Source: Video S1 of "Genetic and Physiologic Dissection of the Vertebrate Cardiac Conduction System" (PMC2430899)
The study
The authors use transgenic zebrafish with a heart-specific fluorescent calcium indicator to map electrical activity optically in intact animals at several ages, and compare it with heart anatomy and with mutants.

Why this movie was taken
It is the youngest stage in the description of normal hearts, a live 24 hpf Tg(cmlc2:gCaMP)s878 embryo at the linear heart tube stage. Heart muscle cells express gCaMP, which is brighter when calcium rises. Movement was blocked with 10 mM 2,3-butanedione monoxime, so changes in signal should not come from contraction. Single-plane widefield epifluorescence, one panel. Each pixel was normalised between its own minimum and maximum over the series and colour-coded: white/red is activated (depolarised), black/blue is repolarised. According to the caption, the sinus venosus pole is on the right and the outflow tract on the left. The frame interval for this stage is not stated (30 ms is given for 48 hpf hearts), there is no clock or scale bar, and many frames in the file are repeats.

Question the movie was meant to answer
Where and when does calcium rise and fall in the heart at this stage, and how does the signal spread, if it does?

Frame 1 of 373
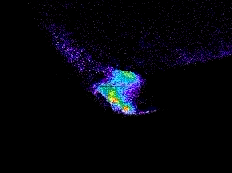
The zebrafish heart at 24 hpf is a simple tube: a thin layer of cardiomyocytes around an endocardial lining, running from the venous pole (sinus venosus) to the outflow tract, with chambers only beginning to be distinguished. In hearts of this age, pacemaker activity generally arises at the venous pole and depolarisation passes from cell to cell through gap junctions. Each depolarised myocyte admits calcium through voltage-gated channels, probably with some release from still-immature internal stores, and calcium then triggers contraction before being pumped away. Here BDM inhibits actomyosin force, uncoupling excitation from contraction, so gCaMP in the myocardium can report calcium, an indirect and somewhat slower readout of voltage. The experiment asks where each rise begins, and whether it crosses the tube as a smooth wave or pauses anywhere, as it would at a specialised delay region.

At this moment calcium is high only in the venous half of the tube, while the outflow half is near baseline. Two small peaks lie along one margin of that active region, and the opposite wall, joined to them by an intermediate bridge, is moderately raised. The arrangement suggests a beat caught early, but incomplete recovery is also possible, and one frame gives no direction. The faint speckle in neighbouring tissue lies outside the heart and is probably background.

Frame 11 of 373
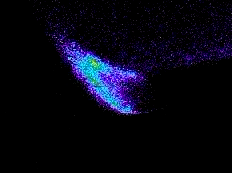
Calcium activation is travelling along the myocardium toward the outflow end while the muscle behind it begins to recover. The uneven calcium in the first note therefore now looks like a wave already under way, not incomplete recovery. The two high patches along one margin merge into a band whose peak shifts stepwise toward the outflow tract. The quiet notch between the two advancing sides fills to an intermediate level, and the opposite wall, farther along the tube, gains a peak of its own. Meanwhile the venous-facing side of the tube falls, and the original patches lose their peak.

The orderly advance fits depolarisation passing between myocytes through gap junctions, with calcium entry at the front and calcium removal, probably by SERCA and Na⁺/Ca²⁺ exchange, behind it. The broad active zone suggests that each transient outlasts local conduction. I see no clear halt in the front. Residual movement could contribute to the changing outline, and the site of initiation lies before this sequence.

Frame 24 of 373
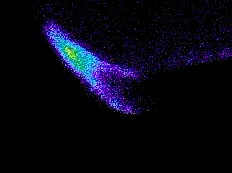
The calcium wave has moved into the outflow half of the tube while the venous half recovers behind it. Myocardium toward the outflow tract first gains its own high patch alongside the older one. The older patch then fades and the new one becomes the peak, while the narrow outflow tip rises from near-baseline to intermediate. Both arms of the tube on the venous side, probably its two walls seen in projection, decline together, so the regions active earlier are also the first to recover.

Once the peak reaches the outflow half it stays nearly in place and strengthens. This probably reflects the slow rise of calcium and of gCaMP's response in cells already excited, rather than stalled conduction, because the tip beyond is also rising. The recovery boundary advances gradually, with no sustained pause, consistent with working myocardium lacking an obvious delay region. Per-pixel scaling gives timing here, not relative calcium concentration between regions.

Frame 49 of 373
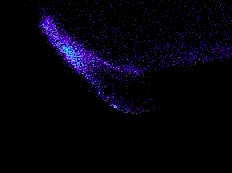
The outflow-half myocardium now recovers, completing the activation that swept up the tube. Its calcium holds near peak at first, while the tip beyond continues to gain signal, then falls steadily. The active zone retreats from its venous-facing edge and narrows to a small intermediate patch in the same place. The venous arms, already low, show no clear new rise.

Calcium is thus being cleared within cells that have stopped receiving new entry, probably as L-type channels close on repolarisation and SERCA and Na⁺/Ca²⁺ exchange remove the remainder; gCaMP's slow unbinding would lengthen the apparent decay. The order is venous first, outflow later, tip last: the patch has already lost nearly half of its calcium signal while the dimmer tip still keeps most of its own lower maximum. Recovery therefore retraces activation, as expected if each region's transient simply starts later the farther it lies from the venous end. The patch still looks brighter than the tip only because it began much higher. Because even the peak stays below full scale, noise probably sets many pixels' maxima, so small regional timing differences deserve caution.

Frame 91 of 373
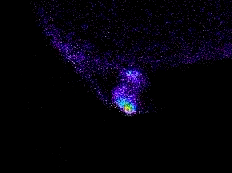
The heart finishes its recovery, rests, and then starts a new beat at its venous end. Calcium in the outflow half decays gradually until that myocardium is barely above background. The whole visible tube then stays quiet until the venous end activates within a few distinct images. A small spot at one margin rises first, the opposite wall reaches half its rise about one distinct image later, and a band then spans the two, while the outflow half remains low.

This fast rise after slow decay fits regenerative calcium entry following pacemaker depolarisation. The tube has rested, so its channels have probably recovered from inactivation and it can conduct again. The venous start supports a pacemaker there, and the leading margin is the earliest site in view, but the true origin may be upstream or out of focus. No slow calcium ramp precedes the rise, though slow pacemaker depolarisation could escape gCaMP.

The band fills the gap between the venous arms, so that gap is probably resting myocardium rather than open space between two walls, as I suggested earlier.

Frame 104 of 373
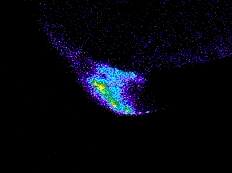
The new beat is conducting along the tube, from the venous end toward the outflow tract. The venous band first gains calcium across its whole width, most strongly along one margin. Its front then spreads into the quiet outflow-side myocardium while the venous-facing edge begins to recover. The peak moves along the same margin, and the opposite side advances with it at an intermediate level, so both sides of the tube take part.

The front keeps advancing with no visible halt, as expected if each myocyte depolarises the next through gap junctions and opens its calcium channels. Cells behind the front are probably still refractory, which would keep conduction one-way. The brighter margin may reflect better signal-to-noise where the wall is edge-on, rather than a preferred pathway. A thin strand reaching from the venous end away from the tube brightens only after the band, so it does not look like the origin; it could be inflow muscle excited secondarily, or a sharp edge shifted by residual movement.

The gap between the venous arms reopens as the band leaves, supporting recovered myocardium there. The pattern repeats the first beat's about 98 to 100 file frames later, suggesting a repeatable route.

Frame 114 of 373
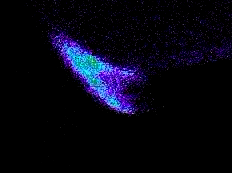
The beat has now spread into the outflow half of the tube, and the myocardium behind it is recovering. Calcium falls along the margin that led earlier, while the opposite wall, closer to the outflow tract, rises to its own moderate peak. The active zone joins across the tube, then the narrow outflow part begins to fill toward the tip, whose far end has not yet clearly risen. The front moves unevenly: it crosses the middle of the tube at roughly half to two-thirds of its earlier pace, then speeds up about two- to threefold into the outflow half. It never stops, so gap-junction current keeps recruiting the next myocytes, but coupling or excitability may already differ along the tube; a wall running obliquely in depth could also distort apparent speed.

Recovery is less uniform than activation. The middle of the venous side fades first, while both margins stay raised, re-forming the two arms. The margins may clear calcium more slowly, but edge-on walls, which put more myocardium in the light path, could also keep them above noise longer.

The opposite wall's peak lies farther along the tube than the leading margin's, so one front reaching it later is enough to explain the delay. The sequence closely repeats the first beat.

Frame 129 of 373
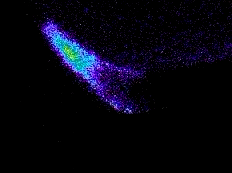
The outflow half of the myocardium reaches its calcium peak while the venous half completes most of its recovery, so the two ends of the tube are now in opposite phases of the same beat. The patch on the opposite wall fades as a new peak forms closer to the outflow tract. That peak strengthens quickly, then holds almost in place and just begins to level off, while the tip beyond it fills further. Both venous arms dim, and the edge of the active zone withdraws from them gradually.

As in the first beat, the stationary peak probably reflects calcium and gCaMP still rising in cells already excited, rather than a conduction block, since the tip keeps gaining signal. In unblocked hearts of this age, such sequential activation drives a peristalsis-like contraction that pushes blood toward the outflow tract; BDM suppresses that force here. The tip's slight outward extension is probably newly activated myocardium, though residual movement could contribute.

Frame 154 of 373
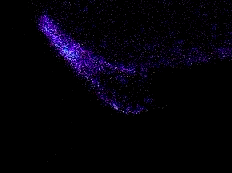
The outflow half of the myocardium leaves its calcium plateau and recovers, ending the second visible beat. Its peak holds briefly, then declines gradually and shrinks in place to a small patch. The narrow tip still gains a little as that peak begins to fall, then fades too, so the most distal cells reach their maximum last, as expected for a wave arriving there late. The venous-facing edge, especially along the opposite wall, loses calcium before the patch does.

Calcium entry has probably ended as the cells repolarise, leaving SERCA and Na⁺/Ca²⁺ exchange to clear what remains; gCaMP unbinding probably stretches this decline. The venous arms stay faint and no new band forms there, so the next beat has not visibly begun.

The outflow end keeps reaching slightly farther outward even as its calcium falls, so residual movement or relaxation now explains that extension better than the newly activated myocardium I suggested.

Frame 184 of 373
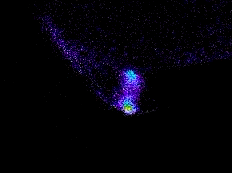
The heart finishes recovering, rests briefly, and fires a third beat from the same venous region. Calcium in the outflow half declines gradually to a faint residue, probably as SERCA and Na⁺/Ca²⁺ exchange finish clearing it. The tube then stays quiet until a band crosses its venous end within a few distinct images, while the outflow half remains near baseline.

The return of activity to the same place, about 93 file frames after the previous band, fits a steady pacemaker at or upstream of the venous end. The interval is a little shorter than the roughly 100 file frames between the first two beats. The repeats are even, two or three file frames per distinct image, so 93 file frames is about 37 images; only the unknown frame interval prevents conversion to a heart rate. The rest probably lasts until pacemaker cells slowly depolarise to threshold; I see no convincing calcium ramp beforehand. Both margins rise together in this beat, within one distinct image, with a weaker bridge following, as expected if a ring of myocardium activates almost together and its walls are seen edge-on. One margin again becomes stronger, so a stronger signal does not by itself mark an earlier start.

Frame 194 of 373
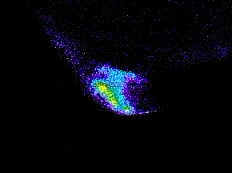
The third beat is conducting from the venous end toward the outflow half, and the first-activated myocardium is already clearing calcium. Both margins of the venous band gain calcium quickly at first. The activity then elongates along the stronger margin, whose peak moves from its venous end to nearer the outflow tract, while the opposite margin advances at an intermediate level. The central venous side dims as the front moves on, reopening the gap between the arms.

The rapid rise with slower recovery fits a brief opening of calcium channels in each newly depolarised myocyte, then slower removal. Because removal outlasts local conduction, much of the tube is active at once.

A quiet notch briefly separates the two advancing sides and then fills. The middle may activate slightly later, or its thin, face-on wall may simply take longer to rise above noise. I see no sustained halt, and this third repeat of the route strengthens the case for stable venous-to-outflow conduction without an evident delay region.

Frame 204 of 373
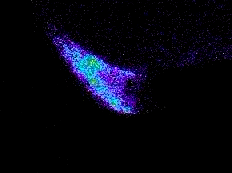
The third beat reaches the outflow half while the myocardium excited earlier clears its calcium. The opposite wall builds a new peak nearer the outflow tract as the stronger margin falls from its maximum. Activity then joins across the tube, and the narrow outflow part begins to fill toward the tip, whose far end is still low. This again fits gap-junction current recruiting successive myocytes, each opening its own calcium channels, with no sustained halt on the way.

Recovery is patchy behind the front. The central venous side fades most, while the stronger margin breaks into two foci: the venous one dims nearly in place, and the other shifts slightly toward the outflow. The "moving peak" of earlier notes is therefore partly neighbouring patches rising and fading in turn, rather than one travelling spot. Slower calcium removal or more myocardium in the light path could sustain these foci. The opposite wall has now peaked late in two complete beats, so its timing looks repeatable rather than noise, and its place farther along the tube is enough to explain it.

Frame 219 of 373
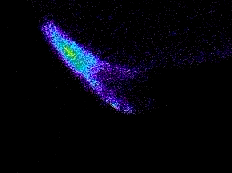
The third beat takes hold in the outflow half of the tube, while the venous half clears most of its calcium. A new focus closer to the outflow tract appears while the opposite wall's patch is still high. It quickly becomes the peak as that patch fades, so the activity passes between groups of myocytes that are briefly active together. The new peak then strengthens more slowly and levels off, while the tip beyond it keeps filling to intermediate, arguing again against a block there.

The outflow half rises about half as fast as the venous half and stays near its maximum about twice as long, now in three beats. These cells, probably fated to become ventricle, may already have longer action potentials or slower calcium entry. In older embryos, at 36 hpf, atrial and ventricular action potentials already differ, and the atrial end has the faster calcium rise (PMC4161048). Greater overlap of myocardium in the narrowing tube could also prolong the apparent plateau.

The venous arms dim, but a small spot on the stronger margin lingers, so recovery there remains patchy.

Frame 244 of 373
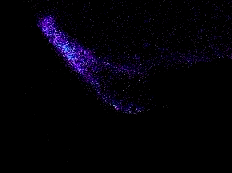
The outflow half of the myocardium passes from plateau into recovery, ending the third beat much as it ended the second. Its peak holds briefly while the tip gains a little more signal, then calcium declines gradually and the active zone shrinks in place. The opposite wall and the venous-facing edge lose calcium first, so recovery broadly follows the order of activation. The plateau region falls furthest, until tip and patch are nearly level, which suggests that the late-activated tip also recovers late.

Calcium entry has probably stopped as these cells repolarise, leaving SERCA and Na⁺/Ca²⁺ exchange to clear the remainder, with gCaMP unbinding slowing the apparent fall. No new venous band forms, so the pacemaker has not visibly fired again.

The spot on the stronger margin persists as flickering specks while the muscle around it empties. I would now attribute it mainly to edge noise or residual movement, rather than to patchy recovery.

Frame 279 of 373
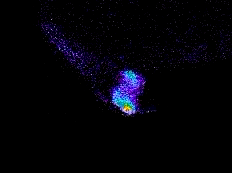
The heart clears the last calcium of its third beat, and the pacemaker fires a fourth. The outflow half declines slowly to a faint residue, while the venous muscle stays near baseline until a band crosses its end within a few distinct images, again strongest at the same margin. That margin rises first, and the opposite wall and a weaker bridge follow about one distinct image later. A ring of myocytes recruited quickly through gap junctions would look like this, with the leading margin nearer the source or simply easier to detect.

This band follows the last by about 94 file frames, close to the previous 93, so pacing here is regular. No rise beyond flicker precedes it, as expected if pacemaker cells depolarise without much calcium entry, or lie out of view.

The outflow half is still losing a little calcium as the venous end fires, so its removal fills most of the cycle and "quiet" in my earlier notes meant nearly, not fully, recovered there. The wave's later arrival probably gives these cells time to regain excitability.

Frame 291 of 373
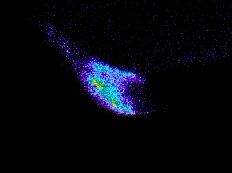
The fourth beat conducts from the venous end into the middle of the tube, with calcium already being cleared behind it. Along the stronger margin the venous focus peaks first. A second focus nearer the outflow then rises and becomes the maximum, and a third appears beyond it as the first two decline. This relay fits successive groups of myocytes firing through gap junctions, each opening its own calcium channels and then clearing calcium more slowly. It also supports the earlier reading that neighbouring patches rise in turn.

The opposite wall advances alongside at an intermediate level, while the central venous side empties and the two arms reappear. The leading edge is again notched between the two sides before it fills, as in the third beat, so the lag is probably repeatable; slightly later activation or a thin, face-on wall could cause it. The front is about halfway along the tube and has not visibly halted, though it moves more slowly here than at the venous end; the narrow outflow part has not yet clearly risen.

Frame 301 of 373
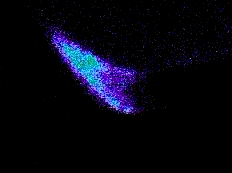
The fourth beat crosses into the outflow half of the tube, while the venous half clears its calcium. The opposite wall builds its peak as both foci on the stronger margin fade nearly in place, so its timing repeats in a third fully seen beat, in keeping with its place farther along the tube. The quiet notch fills between the two sides. The narrow outflow part then gains calcium progressively toward the tip, without a visible halt, and a second focus begins to form beside the opposite wall's patch. The front speeds up here after its slower passage through mid-tube, as in the second beat. This fits gap-junction current recruiting each next group of myocytes, whose calcium channels open in turn.

Behind the front, the central venous side and the opposite arm fall first, and the stronger margin lingers as a weakening strip.

The far end of the tip seems to draw back slightly as the beat approaches it, the reverse of its outward creep during earlier recovery. BDM may therefore leave a little shortening, which could slightly distort local timing, though not the overall venous-to-outflow order.

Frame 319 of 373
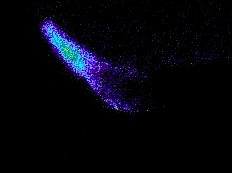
The fourth beat reaches its calcium peak in the outflow half and just begins to recover there, while the venous half nearly empties. The focus closer to the outflow tract strengthens quickly and takes over as the opposite wall's patch fades. It then holds in place and dips at the end, with the tip beyond still gaining signal. This plateau now repeats across all four beats, so it is probably a property of these cells. In the complete beats, calcium there rose more slowly and stayed high longer than at the venous end but then fell at a similar rate, which points to prolonged entry, such as a longer action potential, rather than to slower removal; the narrowing tube could still contribute.

The active zone shrinks from its venous-facing edge and the opposite wall, where SERCA and Na⁺/Ca²⁺ exchange have probably had longest to clear calcium. The stronger margin lingers as a faint strip.

The tip extends outward while its calcium is still rising, so relaxation alone, which I favoured earlier, does not explain it; late-activating distal myocardium and slight residual movement probably both contribute.

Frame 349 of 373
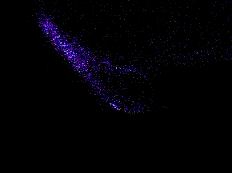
The outflow half of the myocardium clears the calcium of its fourth beat, and the heart returns toward diastole. The tip roughly holds its level while the plateau patch starts to fall, then both fade. The patch shrinks in place until the outflow half is almost evenly low. The fall looks quicker at first and then tails off, as expected if SERCA and Na⁺/Ca²⁺ exchange slow as calcium nears rest. Slow gCaMP unbinding, or the colour scale itself, could give the same shape.

The venous muscle stays near baseline, leaving only thin traces of its two walls and the flickering spot on the stronger margin. No new band appears; at the earlier spacing of about 93 to 100 file frames, the next would be due around the end of the file, so this silence fits the pacing so far.

The tip still creeps outward as its calcium falls, which now favours slight relaxation or residual movement over newly activated distal muscle.

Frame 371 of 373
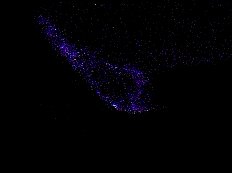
The pacemaker fires a fifth time as the heart finishes clearing its fourth beat. Calcium in the outflow half declines slowly in place to a faint residue. A weak arc then appears abruptly across the venous end. It is fainter than the earlier bands were when first noted and hugs the venous edge, so it catches the upstroke sooner. Matched to the same early phase of the fourth beat, it comes about 99 file frames later, against 93 to 94 for the two intervals before and about 100 for the first. The pacemaker is therefore steady only to within about 8%, as small beat-to-beat changes in slow depolarisation could produce.

Both walls and the bridge between them are raised to similar low levels, with neither clearly leading, as in the third beat; in the second and fourth, one margin led by about one distinct image. The venous rim therefore seems to be recruited nearly together, as expected if gap junctions spread current quickly around it, with any lead close to the time resolution. The true origin could still lie upstream or out of focus.

Before the arc, the venous muscle shows only flicker. The recording ends before this beat's conduction can be followed, but four earlier beats support venous-to-outflow spread without an evident delay region.

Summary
The 24 hpf heart tube works as a pacemaker-driven conducting sheet. Depolarised cardiomyocytes admit calcium, probably recruit their neighbours through gap junctions, then clear calcium more slowly, probably through SERCA and Na⁺/Ca²⁺ exchange. gCaMP shows this calcium cycle, while BDM suppresses most of the contraction that would otherwise pump blood.

A first beat is under way at frame 1, reaches the outflow half by about frame 24 and fades before the next begins. New beats start at the venous end at about frames 89, 182 and 275 (half-rise), and a fifth, faint arc appears at 371. Matched at the same phase, successive beats are about 100, 93, 94 and 99 file frames apart, so pacing is steady to within about 8%. Each of the three beats followed from its start crosses to the tip in about 34 file frames, over a third of the cycle. The outflow half then stays near its peak and recovers last, still losing a little calcium as the next venous rise begins. The fifth beat is not followed.

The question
The movie answers the question clearly for direction and only partly for timing. Calcium rises first at the visible venous end and spreads to the outflow end without a halt. Frames 89–129, 182–219 and 275–319 show complete crossings, and frames 1–24 show part of another. The front is not uniform: in every beat it moves more slowly through mid-tube, then two to three times faster into the outflow half, and slows again at the tip. For comparison, the 48 hpf heart from the same study, shown the same way, holds its front for several images at the atrioventricular canal. Recovery follows the order of activation, with the tip last (129–154, 219–244, 319–349).

The true origin may lie upstream or out of focus. File frames repeat evenly, two or three per distinct image, so relative timing holds, but the unknown interval prevents measuring heart rate or conduction velocity, and a pause shorter than one image could be missed. Per-pixel scaling prevents regional calcium comparisons, and gCaMP reports voltage only indirectly.

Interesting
First, the outflow half rises about half as fast as the venous half and stays near peak about twice as long (16–18 against 5–9 file frames above 80%), then falls at a similar rate. Prospective ventricular cells may already have longer action potentials or slower entry; slower removal is less likely. At 36 hpf the atrial end also has the faster calcium rise, but there its decay is slower than in the ventricle (PMC4161048). I am fairly confident in the difference but not its cause, since overlapping myocardium could contribute. Simultaneous voltage and calcium imaging by light sheet would separate these.

Second, conduction slows in mid-tube and speeds up beyond it in all beats. This could foreshadow the atrioventricular canal, or the tube may bend in depth and distort apparent speed. The opposite wall's later peak, by contrast, is explained by its place farther along the tube. Confidence is fair that the speed change repeats, low that it is electrical. Three-dimensional activation maps and local pacing would test it.

Third, the stronger venous margin starts about one image ahead in the second and fourth beats, but both walls start together in the third and in the faint arc at 371. Pacemaker activity may be spread around the inflow rim, as in the ring of Isl1-positive pacemaker cells described around the venous pole of older zebrafish (PMC3473062), or a hidden focus may recruit it quickly. Confidence is low, because the lead is near the time resolution. Faster voltage imaging and focal ablation around the rim could distinguish these.

